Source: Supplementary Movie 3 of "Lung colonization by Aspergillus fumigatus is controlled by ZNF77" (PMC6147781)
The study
The authors use CRISPR/Cas9 to put a human variant, rs35699176 (a premature stop codon in the transcription factor ZNF77), into 16HBE human bronchial epithelial cells. They compare edited and parental cells, alone and co-cultured with the fungus Aspergillus fumigatus.

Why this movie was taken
It shows the parental, unedited 16HBE cells with A. fumigatus strain CEA10 at 0.1 spores per cell; a companion movie shows the edited cells. Cells were seeded in glass-bottom plates, serum-starved for 48 h, then given spores. Single panel with black borders at the sides, brightfield transmitted light on a confocal microscope (40x dry objective), 37 °C, 5% CO2. There is no fluorescent marker; everything is in grey levels. The methods give one image every 30 min for 11 h; the printed clock (read as h:min:s) goes from 02:00:00 to 11:00:00 in the usable frames. Scale bar 15 µm. White asterisks are drawn on at least some frames; the text does not say what they mark.

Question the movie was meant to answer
What do the fungal spores do over time on a layer of parental bronchial cells, and when does any change become visible?

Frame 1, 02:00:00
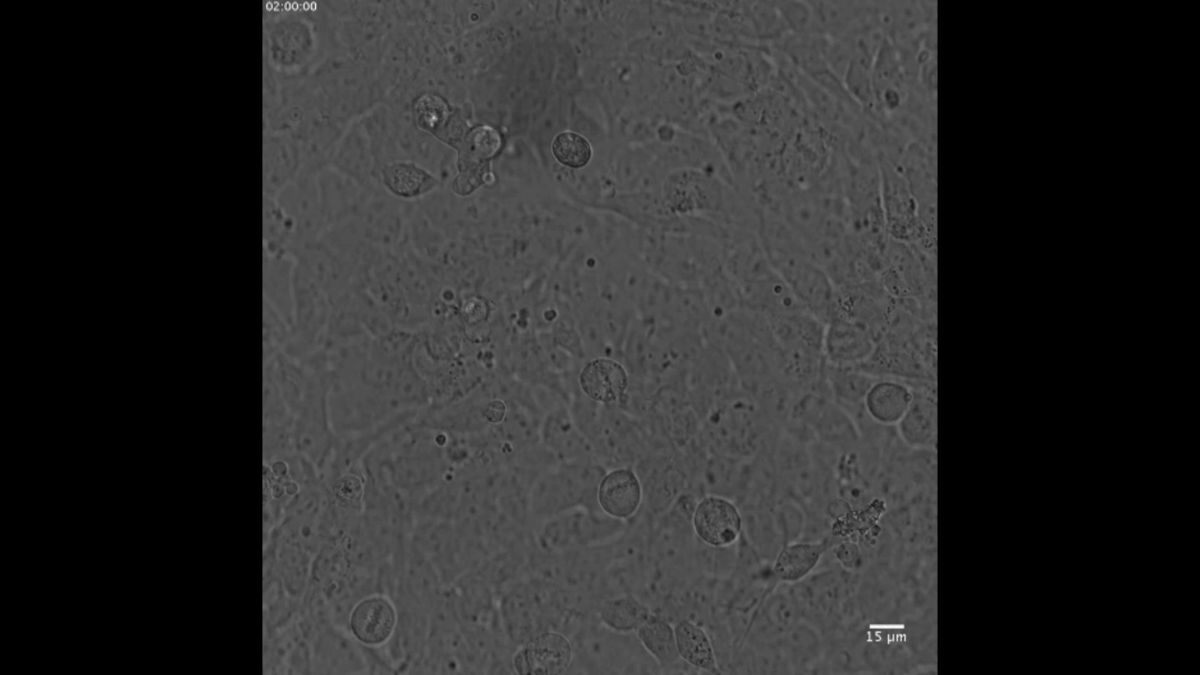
The system is a sheet of human bronchial epithelial cells meeting the airborne mould *Aspergillus fumigatus*. In the airway, such cells form a barrier joined by cell-cell contacts and can bind and engulf inhaled conidia (spores). A conidium arrives dormant, with a melanin and hydrophobin coat. Warmth, water and nutrients wake it: it takes up water, swells, then polarises its growth into a germ tube that extends as a hypha. In other work this takes several hours at 37 °C. The experiment asks how far this programme runs on parental cells with intact ZNF77, as the baseline for the edited line.

At 2 h the epithelium is largely spread and flat, so its borders are faint. Several cells are rounded; at least two carry a band across the middle, probably a metaphase plate, suggesting that some cells still divide despite serum starvation. Others, including a blebbed, refractile group and a granular clump, look stressed or dying, and this cannot be pinned on the fungus so early. The small, dark, round bodies of about 3–5 µm scattered singly or in small groups are probably conidia, resting or beginning to swell, though some may be debris. None has a visible germ tube. Brightfield cannot show whether they lie on or inside cells.

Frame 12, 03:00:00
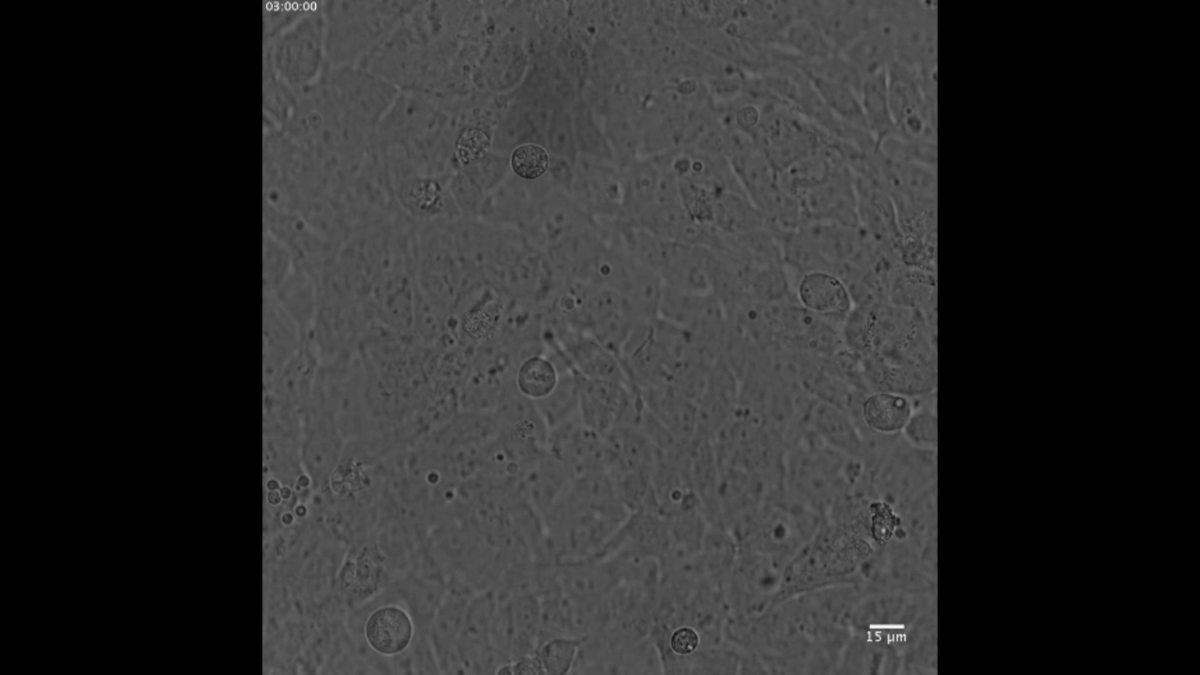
The epithelium is still cycling and replacing cells while the fungus stays in its round, pre-germination stage. One of the cells with a mid-cell band at 2 h split into two rounded daughters that flattened back into the sheet by 3 h, supporting the metaphase reading. Two other rounded cells also gave pairs that respread, and a newly rounded central cell now carries a plate. The other banded cell near the bottom left is still round and undivided; its plate is no longer clear, perhaps because it has turned.

Death runs alongside: near the lower border, a cell became a dense, blebbed clump and then a small granular sphere, probably apoptosis, with no sign that spores caused it. Parts of the upper blebbed group flattened, so my earlier stressed-or-dying reading does not fit all of it; some blebs may have been post-mitotic.

The presumed conidia, including the cluster at the left edge, show no germ tubes. Focus differences prevent judging swelling.

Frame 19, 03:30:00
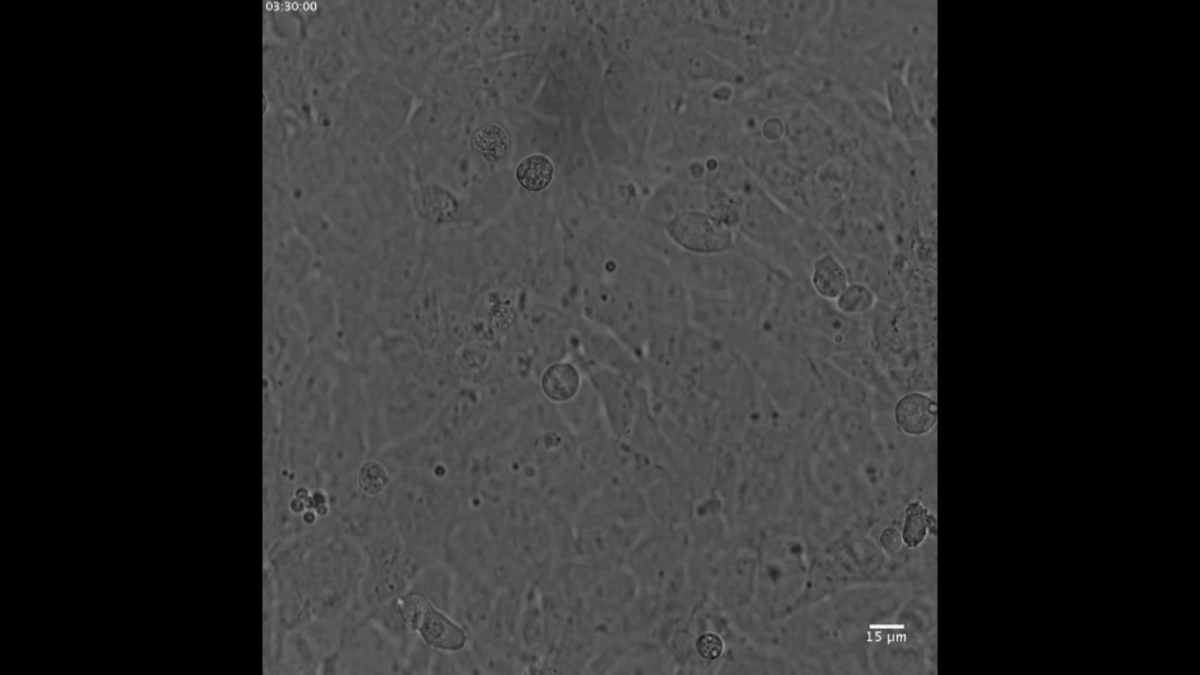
The epithelium keeps dividing while the fungus remains in its round, pre-germination stage. The large round cell near the bottom left, still undivided at 3 h, is now an elongated, two-lobed body with a constriction. It is probably two daughters respreading, which supports the earlier mitotic reading. On the right, an oval cell has given way to two touching, smaller cells, probably another division. The central cell has lost its visible plate but stays round and single, so it may have turned or be entering anaphase. Above it, a smooth spindle-shaped cell now stands out from the flat sheet beside granular material. It could be rounding for mitosis or retracting under stress.

The dense clump at the lower right now has a smooth, round body beside it, possibly a bleb from a dying cell.

The presumed conidia at the left have drawn into a tighter group, suggesting they are loosely held and can shift or adhere to one another. They still show no germ tubes, and swelling remains unclear.

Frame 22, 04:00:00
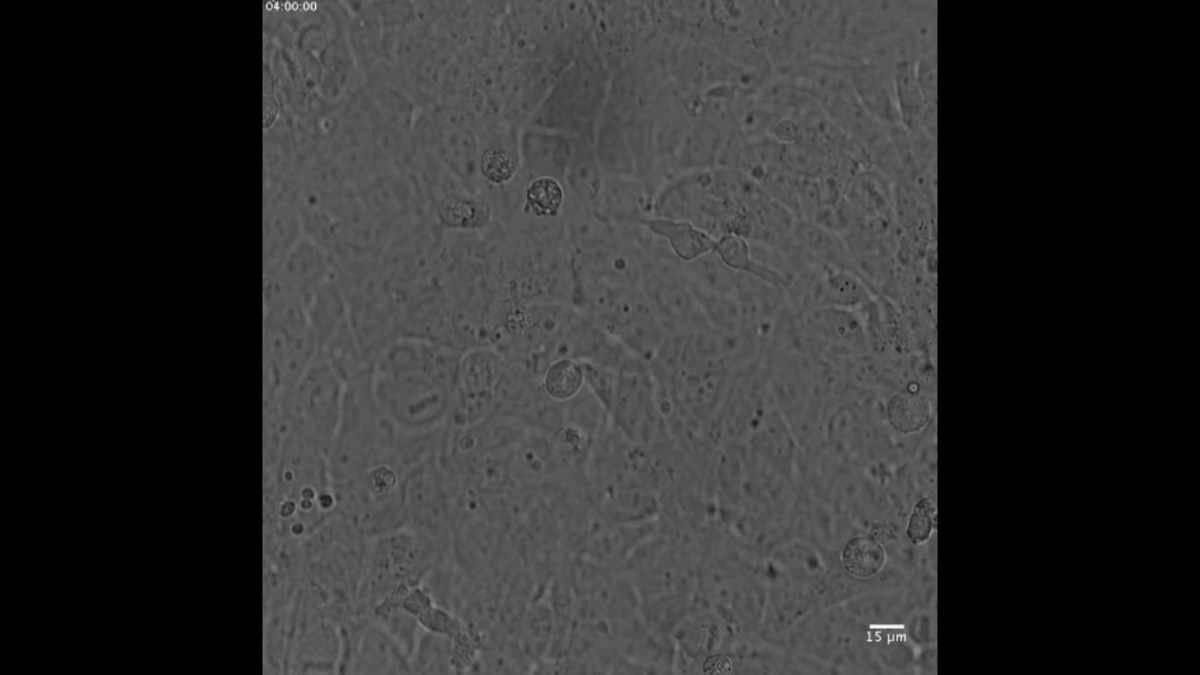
The epithelium is still dividing, and the fungus has not visibly germinated. The spindle-shaped cell above centre has become two bodies joined by a narrow neck. This favours late cytokinesis, with the neck probably an intercellular bridge, over my stress alternative. The daughters seem to be pulling apart, each with a long tapering process on its outer side. These processes are continuous with the cell bodies, so they are cell extensions rather than germ tubes.

The right-hand pair has flattened into the sheet, and the bottom-left pair is spreading with irregular edges. A broad, still fairly flat cell left of centre now shows a sharp bar, probably a metaphase plate, and a newly rounded cell at lower right has a fainter band. The central cell remains round and undivided, perhaps delayed in mitosis.

A granular round cell at upper left has become coarser and knobbly along its lower edge, consistent with blebbing and early death.

The presumed conidia at the left have loosened again, so their earlier clustering was not stable adhesion.

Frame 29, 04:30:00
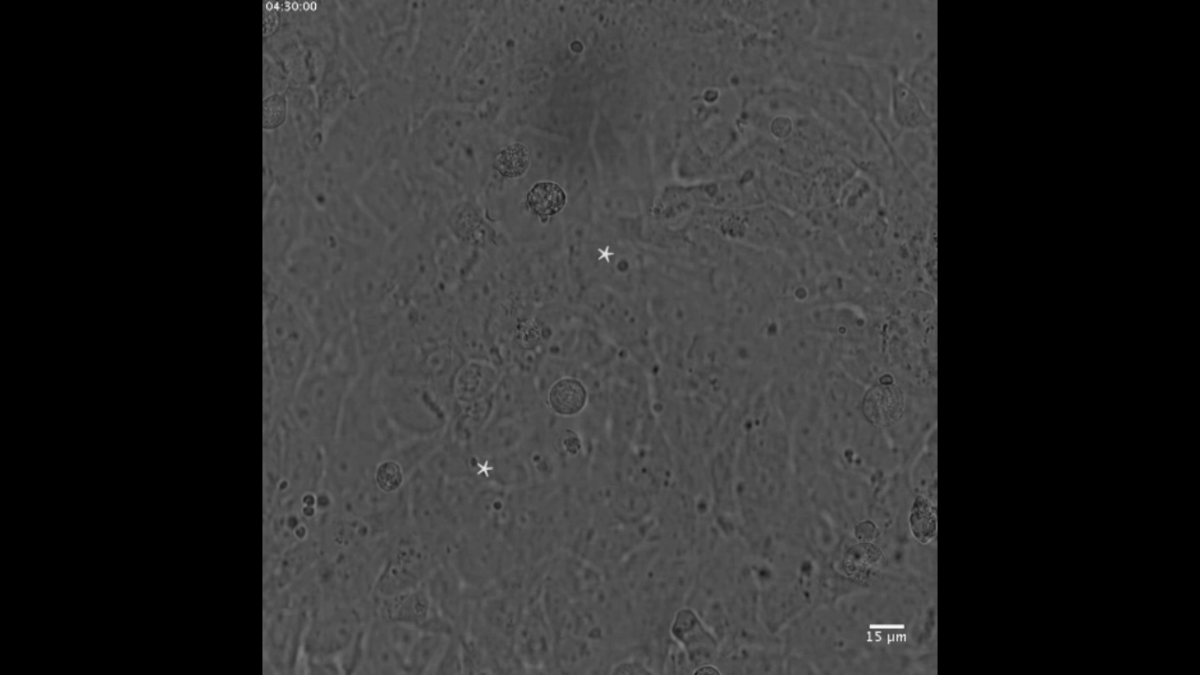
The epithelium is completing one division while another waits in metaphase, and the fungus still shows no germ tube. The joined daughters above centre have lost their rounded bodies and neck, and the cells there are flat. They probably respread and rejoined the sheet, though the final cut between them was not seen. The bottom-left pair has also largely flattened.

In the broad cell left of centre, the chromosome bar persists but has turned by roughly a right angle without splitting. The spindle has probably rotated within the sheet; in other epithelia, cortical dynein pulling on astral microtubules does this. The central cell remains round and undivided, strengthening the case for mitotic delay or arrest.

The knobbly upper-left cell is smoother, with one clear bleb, so my early-death reading is less secure. The lower-right banded cell has become granular and lost its clear rim: early respreading or damage are both possible.

The newly drawn asterisks sit beside small round bodies, probably flagging conidia to follow.

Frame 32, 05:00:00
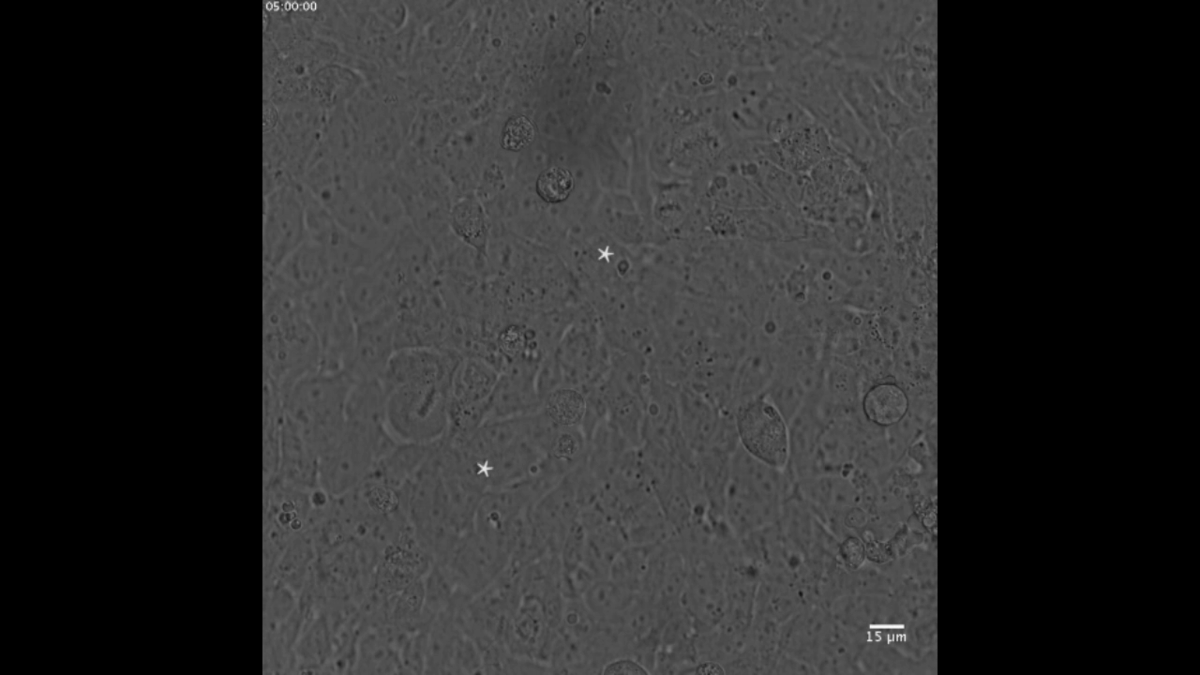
The fungus may be at the threshold of germination. The conidium beside the upper asterisk has stayed in place but changed from round to slightly pointed at one end, and another near the top carries a small bump. Either could be the first polarised bulge, where wall growth focuses at one site, but a tilt or attached particle would look similar; the points need to lengthen. The cluster at the left still shows only round bodies.

In the epithelium, the broad cell left of centre still holds its chromosome bar, which has swung by a large angle again while the cell margin has become distinct and rounder. The spindle is therefore still turning, and anaphase has not begun after about an hour. Right of centre, a smooth lens-shaped cell has emerged from the flat sheet, either rounding for mitosis or retracting; the dark inclusion near its tip could be a vacuole or a conidium.

At lower right, the granular cell is now adjoining irregular bodies and debris, which favours damage over respreading. The two upper granular cells shifted, so they are probably loosely attached.

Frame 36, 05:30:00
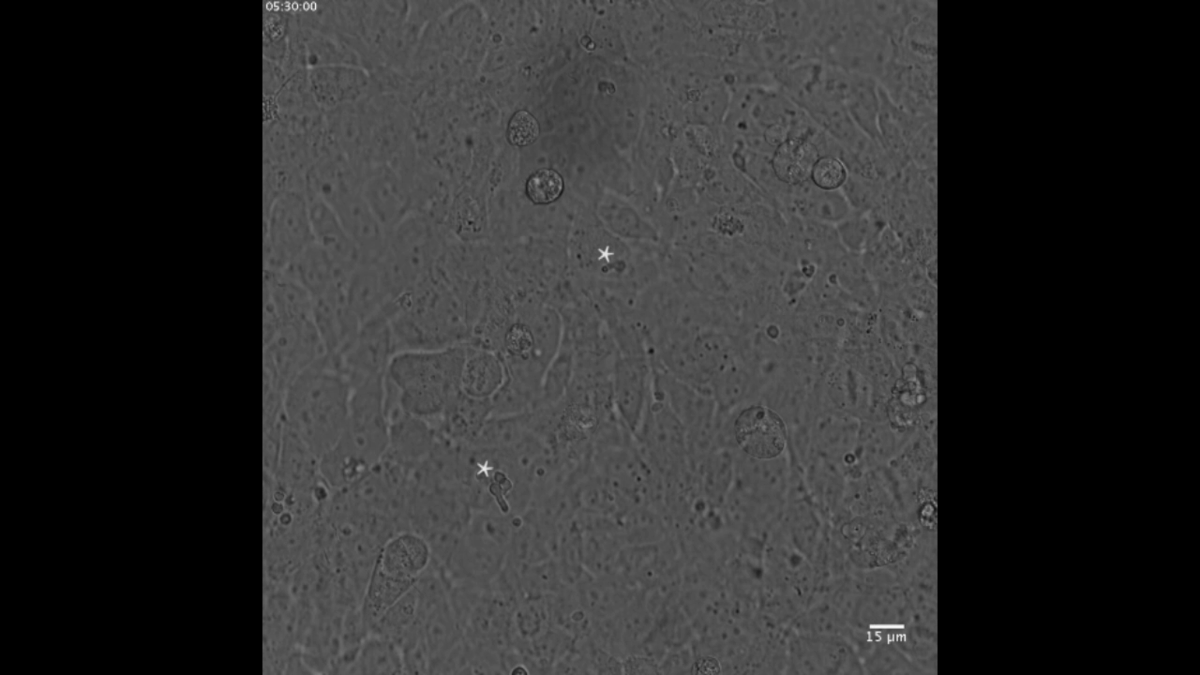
The fungus now appears to be germinating, the first convincing sign in this movie. Beside the lower asterisk, one or two round bodies carry a short, blunt-ended process, giving a germling roughly 15 µm long. This fits a conidium fixing a growth site and delivering wall-building vesicles to one tip. A tube this long was probably not made from nothing in 30 min; part may have been out of focus earlier, or the germling may have moved in. The pointed conidium by the upper asterisk now has a smaller body alongside, consistent with a short germ tube or an attached particle; two conidia near the top look similar. The left cluster stays round, so germination is asynchronous.

In the epithelium, the lens-shaped cell has become round, favouring mitotic entry, although detachment would look similar. The long-delayed chromosome bar is gone, but no clear daughter pair shows that division finished. Where the smooth round cell sat at right, there is now a blebbed, refractile clump, probably dying; no hypha can be made out on it, but bright material could hide a germling.

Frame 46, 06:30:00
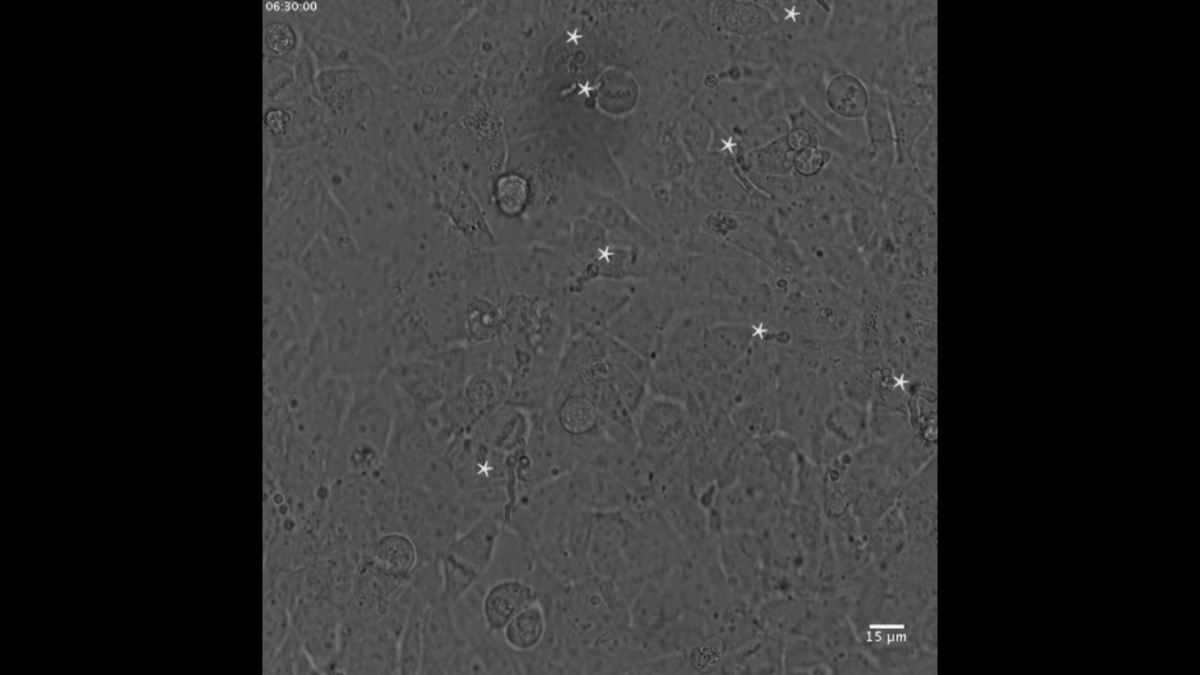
The fungus has moved from isolated germination to germination across the field, with established germlings lengthening. The germling by the original lower asterisk has grown from about 15 to roughly 30 µm, its gain rising from about 5 to 10 µm per half hour as tip growth takes hold; a neighbouring conidium beside it bears a second, curled tube. Tubes have also appeared at upper right and beside conidia near the top. A round conidium right of centre became pear-shaped, then put out a short tube in place, the clearest full sequence so far. The pointed conidium near centre now bears a longer process, favouring a germ tube over an attached particle. The left cluster remains round, so timing still varies between spores.

Epithelial division continues close to the fungus: a rounded cell touching a flagged conidium near the top holds a metaphase plate, and so does a cell against the lower germlings. The inclusion-bearing round cell divided and respread, confirming mitosis over detachment. At the right edge, a curved, probably fungal tube lies against the dying clump. It was already there at 6 h, within half an hour of the first blebbing, so which came first is not resolved.

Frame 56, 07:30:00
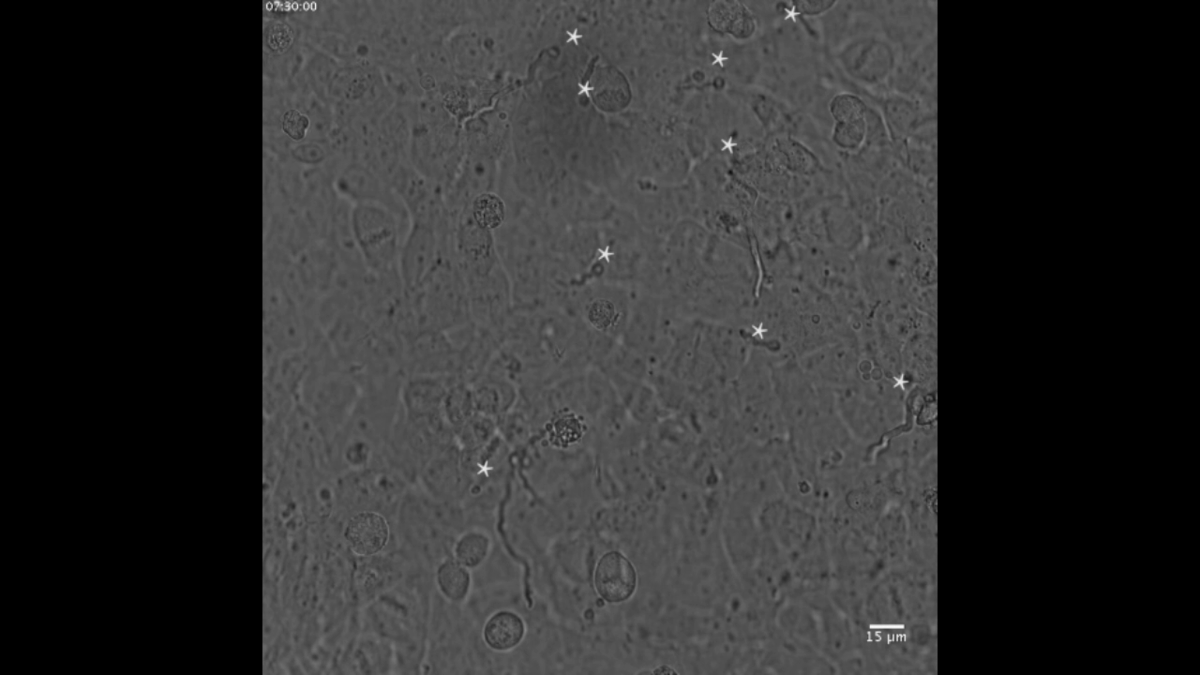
The fungus has shifted from germ-tube emergence to sustained hyphal growth over a still-dividing epithelium. The longest hypha, by the original lower asterisk, has gone from about 30 to 50 to nearly 70 µm in two half-hour steps, consistent with vesicles continually feeding wall synthesis at its tip. Its bends suggest the tip reorients, perhaps around cells. The upper-right germling's hypha is close behind, from about 35 µm at 7 h to 60 µm; the one near the upper left has also passed 50 µm and the right-edge one has lengthened. The germlings near centre and right of centre remain short.

The round central cell, probably the one delayed in mitosis, was contacted by a short process from the lower germlings by 7 h and became granular and heavily blebbed by 7:30. Here contact precedes apoptosis-like death, so fungal injury is plausible, but death from failed mitosis remains an alternative.

Proximity alone does not stop division: beside the longest hypha, a metaphase cell rounded, then split into two daughters. The flagged cell near the top still holds its plate after an hour, with a fungal process along its edge.

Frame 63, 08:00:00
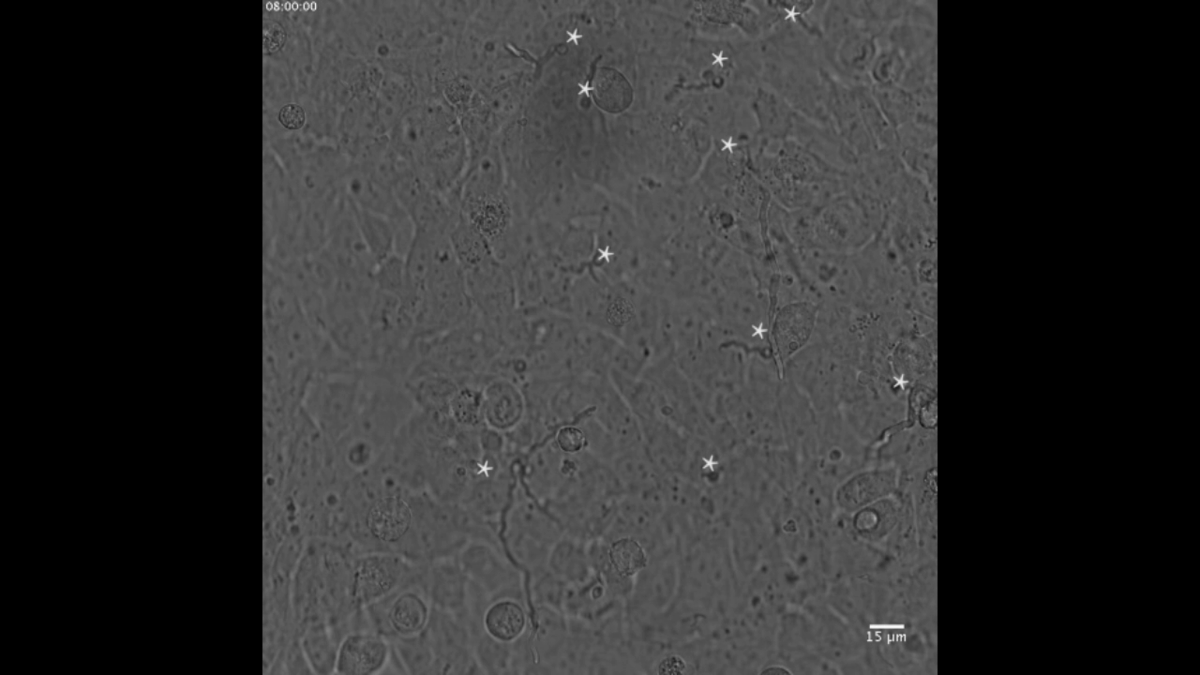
The fungus is now extending several hyphae at once over a sheet that still covers the field. The lower germlings, a side-by-side pair, grow from three tips: the longest hypha gained about 20 µm, the arm toward the central cell grew past it, and the third lengthened less. The hypha from the upper-right germling advanced roughly 35 µm past the short germling right of centre, about 1.2 µm/min, so its tip must be supplied faster. The upper-left hypha now forks about 12 µm from its spore: a new arm of roughly 17 µm points away while the older arm is faint, probably out of focus. This looks like the first lateral branch, a second growth site set up behind the original tip.

The blebbed central cell has condensed to a small, dense sphere with fragments nearby, favouring completed apoptosis-like death. The arm runs along its edge, but penetration cannot be seen.

The daughters beside the longest hypha are no longer rounded and probably respread. Close to that germling pair, another cell has rounded with a bar-like centre, probably entering mitosis. A teardrop-shaped cell now stands against the right-hand hypha; it may be rounding for mitosis or retracting from injury. The sheet shows no clear hole.

